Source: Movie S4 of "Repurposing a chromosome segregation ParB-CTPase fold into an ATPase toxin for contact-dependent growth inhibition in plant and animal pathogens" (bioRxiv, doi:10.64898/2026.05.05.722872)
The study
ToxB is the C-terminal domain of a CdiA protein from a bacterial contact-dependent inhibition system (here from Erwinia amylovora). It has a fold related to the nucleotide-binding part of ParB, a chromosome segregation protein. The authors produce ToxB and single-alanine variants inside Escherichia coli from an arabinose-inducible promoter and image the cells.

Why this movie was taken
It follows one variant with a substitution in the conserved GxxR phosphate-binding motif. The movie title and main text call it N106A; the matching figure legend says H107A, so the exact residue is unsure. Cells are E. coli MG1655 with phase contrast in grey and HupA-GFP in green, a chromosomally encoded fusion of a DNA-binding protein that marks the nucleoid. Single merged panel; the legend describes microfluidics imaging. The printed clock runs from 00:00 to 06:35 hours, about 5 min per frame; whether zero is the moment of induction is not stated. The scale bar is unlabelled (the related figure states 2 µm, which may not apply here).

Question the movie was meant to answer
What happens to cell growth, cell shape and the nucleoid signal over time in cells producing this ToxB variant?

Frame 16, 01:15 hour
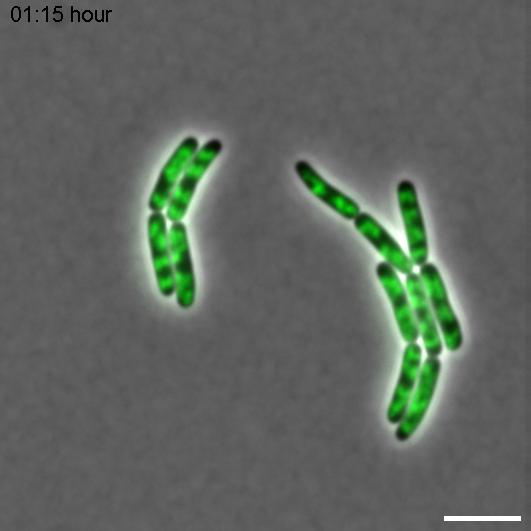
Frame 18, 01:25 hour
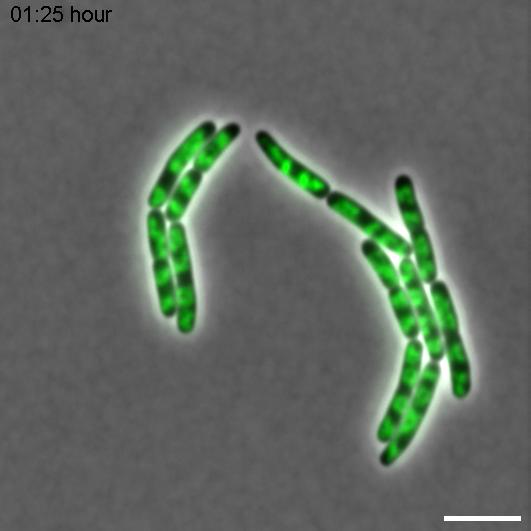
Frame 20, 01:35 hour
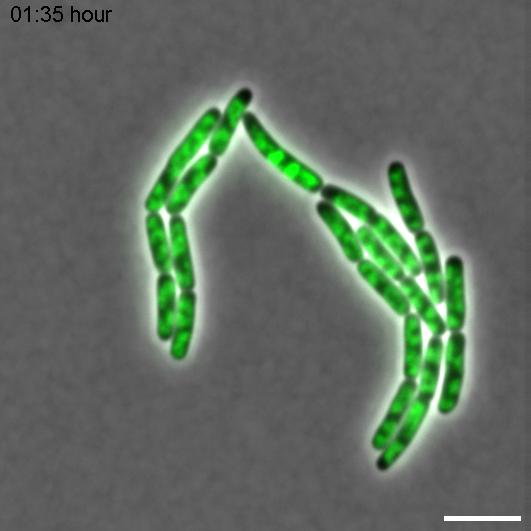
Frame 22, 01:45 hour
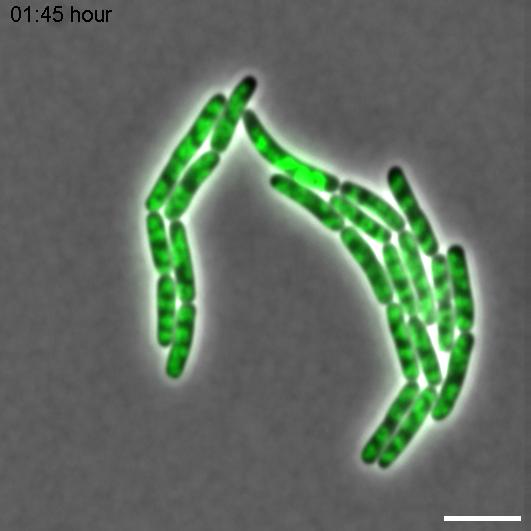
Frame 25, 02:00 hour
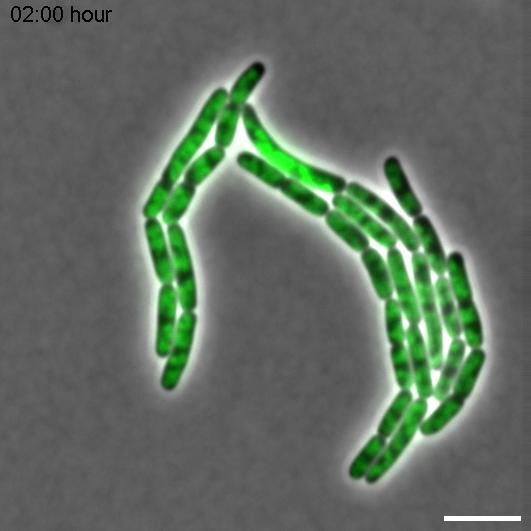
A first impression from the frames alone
One end-of-lineage cell fuses its nucleoid lobes into a bright mass and never divides again, while its relatives divide normally. Seen: this cell has ordinary lobes at 01:05 to 01:15. Its HupA-GFP gathers into three bright lumps by 01:25 to 01:40, which merge by 01:45 to 01:50, spread, and break into speckles by 02:50. No septum forms, although neighbours divide beside it. Inference: a single-cell failure of segregation with failed or blocked division, resembling the wild-type ToxB course described in the summary. The defect starts before colony-wide slowing, so starvation alone explains it poorly. A cell with more active toxin is one explanation. Spontaneous DNA damage with SOS filamentation, or local HU excess, are others. If it is toxin, the variant keeps the nucleoid activity but rarely reaches the needed dose.

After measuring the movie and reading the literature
One filament with a fused nucleoid, already shown
One bacterium of about twenty making the weakened toxin fused its DNA bodies into a bright rod and grew into a long undivided filament while its sister divided, but the source paper already marks this very cell with arrowheads as its example of nucleoid collapse.

The observation stands, for one cell. At 01:00-01:05 a cell divides at the outer end of the right-hand family. The inner daughter divides again by 01:40; the outer daughter never does. Its HupA-GFP is ordinary at 01:15 and an outlier at 01:25, forms three or four lumps, and merges into a rod by 01:45-01:55. Across frames 20-25 it is the only such cell, 1 of 19-22 segmented. The mass then spreads, speckles and fades while the cell lengthens to 193 px. The rod is partly clipped in the merged file, but the gaps between lobes really fill.

The cause is untested. Toxin level, SOS activity and empty-vector lineages are all missing, and none can be obtained from these files.

The timing claim needs trimming. Brightening leads the colony's slowing by about 10 min, and merging falls within it. The cell elongated less than its sister before fusing (1.7x versus 2.3x), then more than its relatives (about 1.8x against 1.2-1.3x).

Wild-type Movie S3 shows the same order: lobes merge and brighten, division is incomplete, a nucleoid-free pole grows. That favours a toxin effect, at about even odds. Four results go against it: wild-type cells nearly stop elongating once compact; their mass is said to stay condensed, whereas this one spread; the most collapsed cell grew longest; and 1 of about 20 sits poorly with population-wide DAPI condensation in N106A, n=477, although strain and stain differ. A sporadic filament therefore remains a serious rival. Wild-type ToxB does not induce SOS, which excludes toxin-driven SOS, not chance SOS. Variable promoter timing is weak, because P_BAD switches on nearly together at high arabinose.

The event is not new. The text reports nucleoid collapse, failed segregation and death for this variant, citing this movie, and Figure S6D places its only arrowhead at 100 and 120 min on this cell. The first reader's idea that the variant 'rarely reaches the dose' is not shown, and the DAPI population data speak against it.

What the paper leaves out is modest: in this movie the early collapse is one cell of about twenty, its sister keeps dividing, and a second long undivided cell keeps its lobes apart. This is a caution about a representative example. Deciding more needs counts of fused-nucleoid filaments in empty-vector, variant and wild-type lineages, with toxin level and SOS read in the same cells.

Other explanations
1. Toxin-independent sporadic filament (spontaneous DNA damage with SOS, or failed decatenation): about 33%. For: 1 of about 20 cells, long continued growth, later spreading of the mass, no empty-vector movie; Figure 6F has sparse high-reporter cells in empty vector as well as ToxB. Against: same order of events as Movie S3. Wild-type ToxB does not induce SOS, which argues against toxin-driven SOS only.
2. Local HupA-GFP excess compacting DNA: about 7%. For: whole-cell mean GFP is 1.5x relatives at frame 21. Against: p95 rises (frame 18) before the mean is clearly raised (frame 20); wild-type cells brighten too.
3. Variable P_BAD switching time as main cause: about 5%. PMC3935871 finds nearly simultaneous switching at high arabinose, median 4 min at 0.2% in a strain that cannot degrade arabinose; the paper used 0.2%.
4. Display artefact: under 3% for the event; clipping exaggerates the solid rod.
5. Starvation: unlikely as medium was perfused and the sister divided. Old-pole inheritance alone: unlikely, as the left family's dark-tip cell divides.

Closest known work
Nearest is the source preprint 10.64898/2026.05.05.722872 (opened): same cell, same event. What is left is only the count (1 of about 20), the sister comparison and the long later growth. PMC3871593 (opened): mild MukB overproduction from pBAD condenses chromosomes and arrests E. coli without SOS filamentation; different protein, and I read only passages, which give no single-cell filament of this kind. PMC3935871 (opened): single-cell P_BAD timing, which weakens the timing rival. PMC12187137 (not opened; abstract): polysomes help split and segregate nucleoids; context only. PMC10980228 (not opened; abstract): bicyclomycin generates ROS and blocks division; different agent. Search 23 returned no other ToxB paper.

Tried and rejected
Repeated or spliced frames: mean frame differences over frames 13-39 show no zero. Saturation as sole cause: rejected, gaps fill and the authors' GFP panel agrees. Hidden septum: the axis stays dark (red up to about 61; one 69 at frame 20 where the trace met the cell end or junction), while traces crossing true junctions reach about 60-88, so this margin is narrow and the call rests on viewing too. Automated segmentation lost the outlier at frames 27, 44 and 80, so lengths come from traced axes. Search for spontaneous SOS filament frequency gave no usable rate.

